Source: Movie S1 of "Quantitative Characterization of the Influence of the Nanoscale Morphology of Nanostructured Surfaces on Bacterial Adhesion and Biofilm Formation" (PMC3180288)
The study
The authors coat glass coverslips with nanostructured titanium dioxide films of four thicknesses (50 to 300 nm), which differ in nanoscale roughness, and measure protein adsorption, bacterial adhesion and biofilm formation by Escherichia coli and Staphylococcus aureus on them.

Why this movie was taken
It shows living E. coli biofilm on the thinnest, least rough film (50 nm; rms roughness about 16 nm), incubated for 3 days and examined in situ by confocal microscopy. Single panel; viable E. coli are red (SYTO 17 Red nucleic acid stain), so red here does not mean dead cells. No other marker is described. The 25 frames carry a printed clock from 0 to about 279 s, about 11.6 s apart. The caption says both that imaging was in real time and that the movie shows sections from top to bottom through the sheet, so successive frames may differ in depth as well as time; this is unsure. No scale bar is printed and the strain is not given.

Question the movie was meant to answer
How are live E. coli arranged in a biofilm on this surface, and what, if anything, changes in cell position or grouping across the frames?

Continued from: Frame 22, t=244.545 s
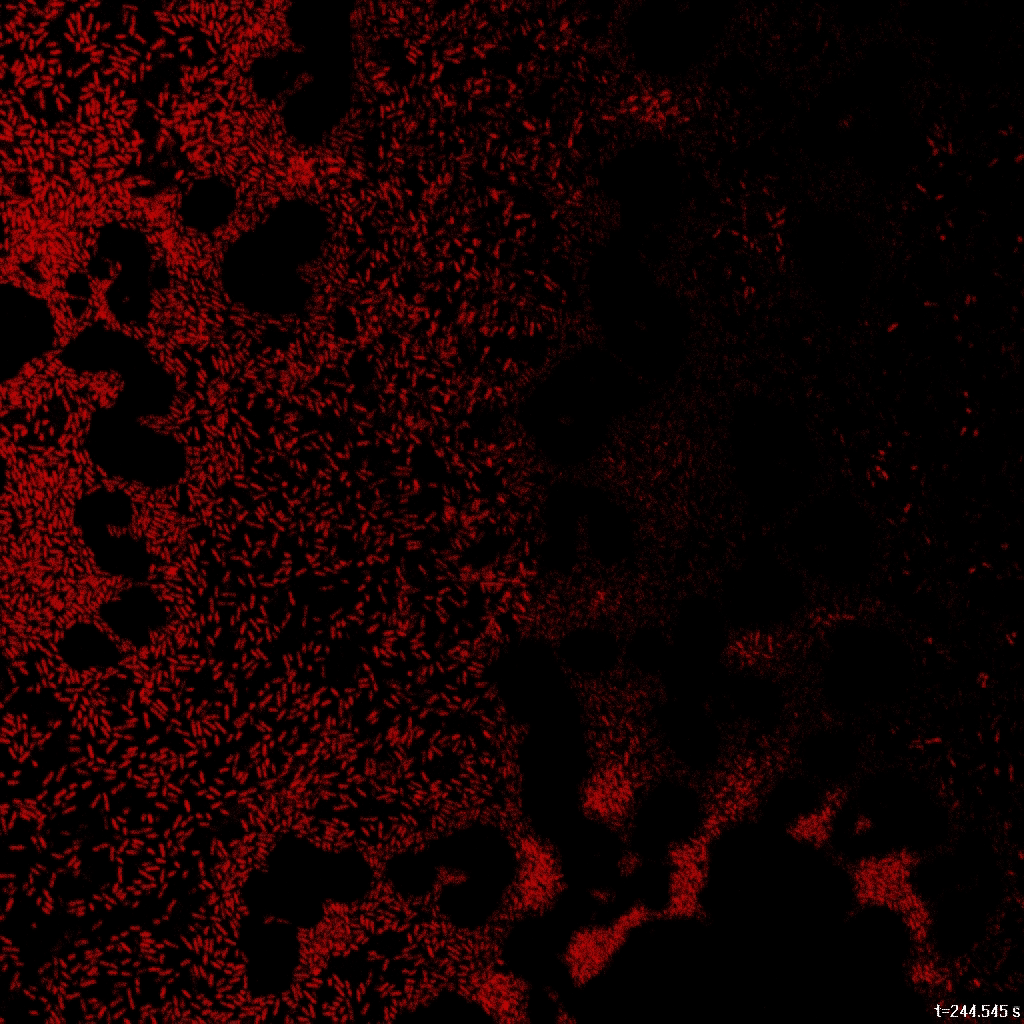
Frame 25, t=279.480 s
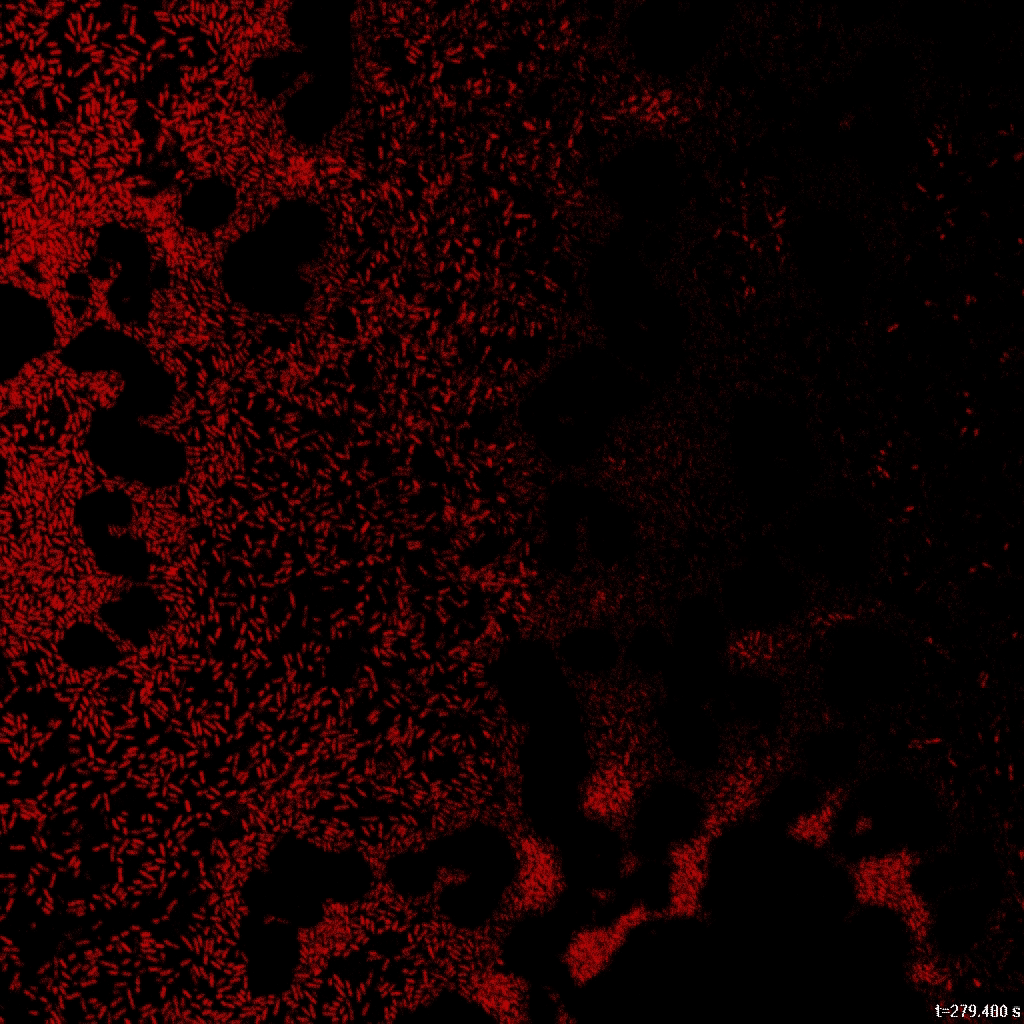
The biofilm ends as it began, a mosaic of crowded and sparse rods held in place. In this last half-minute the cells around the left-hand voids keep their neighbours and angles, and the thin bridges stay joined. On the weak side the picture is looser: the rod that turned swings part of the way back, one of the two recently visible bodies at the outer margin is gone by the end, and a new pair shows up elsewhere along that margin. These could be weakly tethered or drifting cells, or cells entering and leaving the section. Over about 279 s, then, the community keeps a stable arrangement in which a few cells pivot, rather than regrouping, probably because adhesins and matrix restrain even well-separated cells. Slow growth or matrix turnover could continue unseen.

SYTO 17 signal around the central voids and on the weak side is now about 40% of its starting value, and many rods there are too faint to follow. In the sparse area beyond the left-hand voids it has risen by about half. Opposite trends point to a small focus shift through a tilted sheet. The recurring rods make a full top-to-bottom passage through the sheet unlikely here.

SYTO 17 probably enters both live and dead bacteria, so viability rests on the authors' description rather than on this signal alone. How roughness shapes the pattern needs the other films.

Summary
E. coli forms a connected but uneven sheet on the 50 nm titania film. Loosely spaced, mixed-orientation rods alternate with crowded, locally aligned bands around rounded cell-free spaces. From 0 to 279 s, nearly all traceable rods kept their places, angles and neighbours, and narrow cell bridges stayed intact. Since even separated rods stay put, adhesins or unstained matrix probably hold them; in other E. coli biofilms, curli give rigidity and adhesion, and modified cellulose gives cohesion [PMC13432020]. A handful of isolated cells were freer. Several swung by roughly 30 to 55 degrees in place, and a few cell-sized bodies at the outer weak margin shifted, appeared or vanished.

SYTO 17 signal changed in opposite directions from the first half-minute. By 279 s it had fallen to about 40% around the central voids and on the weak side, but risen by about half in the sparse area beyond the left-hand voids. The packed cells between changed by only a few per cent, and clumps beside the large void faded less than nearby loose cells. This favours a slow focus shift through a tilted, uneven sheet, with little uniform bleaching, rather than death or dispersal.

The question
The movie answers partly. It clearly shows the arrangement: a patchy sheet with sparse, mixed-orientation rods, side-by-side groups and crowded bands bordering voids. The groups do not rearrange. The typical isolated rod moved less than a tenth of its length and turned by about a degree, while rare cells pivoted about an apparent attachment. I see no clear division or directed swimming. Bodies that vanish at the weak margin could have detached or left the section, and central cells that fade out cannot be judged.

Recurring rods argue against a complete top-to-bottom passage. Time and a small depth change remain mixed, SYTO 17 alone does not prove viability, and one film cannot show the effect of roughness.

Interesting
First, crowded cells border many rounded, scalloped voids. Capillary retraction, bubbles or matrix contraction may have gathered cells at the rims, or the voids may be growth-made channels. The pattern is clear, its cause uncertain. Fluorescent dextran, matrix stains, reflection imaging and growth without rinsing could distinguish these.

Second, most well-separated rods stay as still as crowded ones, yet a few pivot or tip without leaving. Probably most are attached along their length or embedded in matrix, and the few are held near one point. I am confident of the motion, less so of the mechanism. Fimbriae, curli and polysaccharide mutants, combined with controlled shear or optical tweezers, could test it.

Third, a few weak-side cells hold or gain signal while most neighbours fade, and clumps near the large void persist. They may sit at a different height, as the start of a second layer or raised ridges. The loose bodies at the weak margin hint that the section there reaches fluid above the sheet, but this is a guess. Calibrated z-stacks at fixed times, with a surface reference and bleaching control, would test it; lineage tracking could show whether growth builds the height.

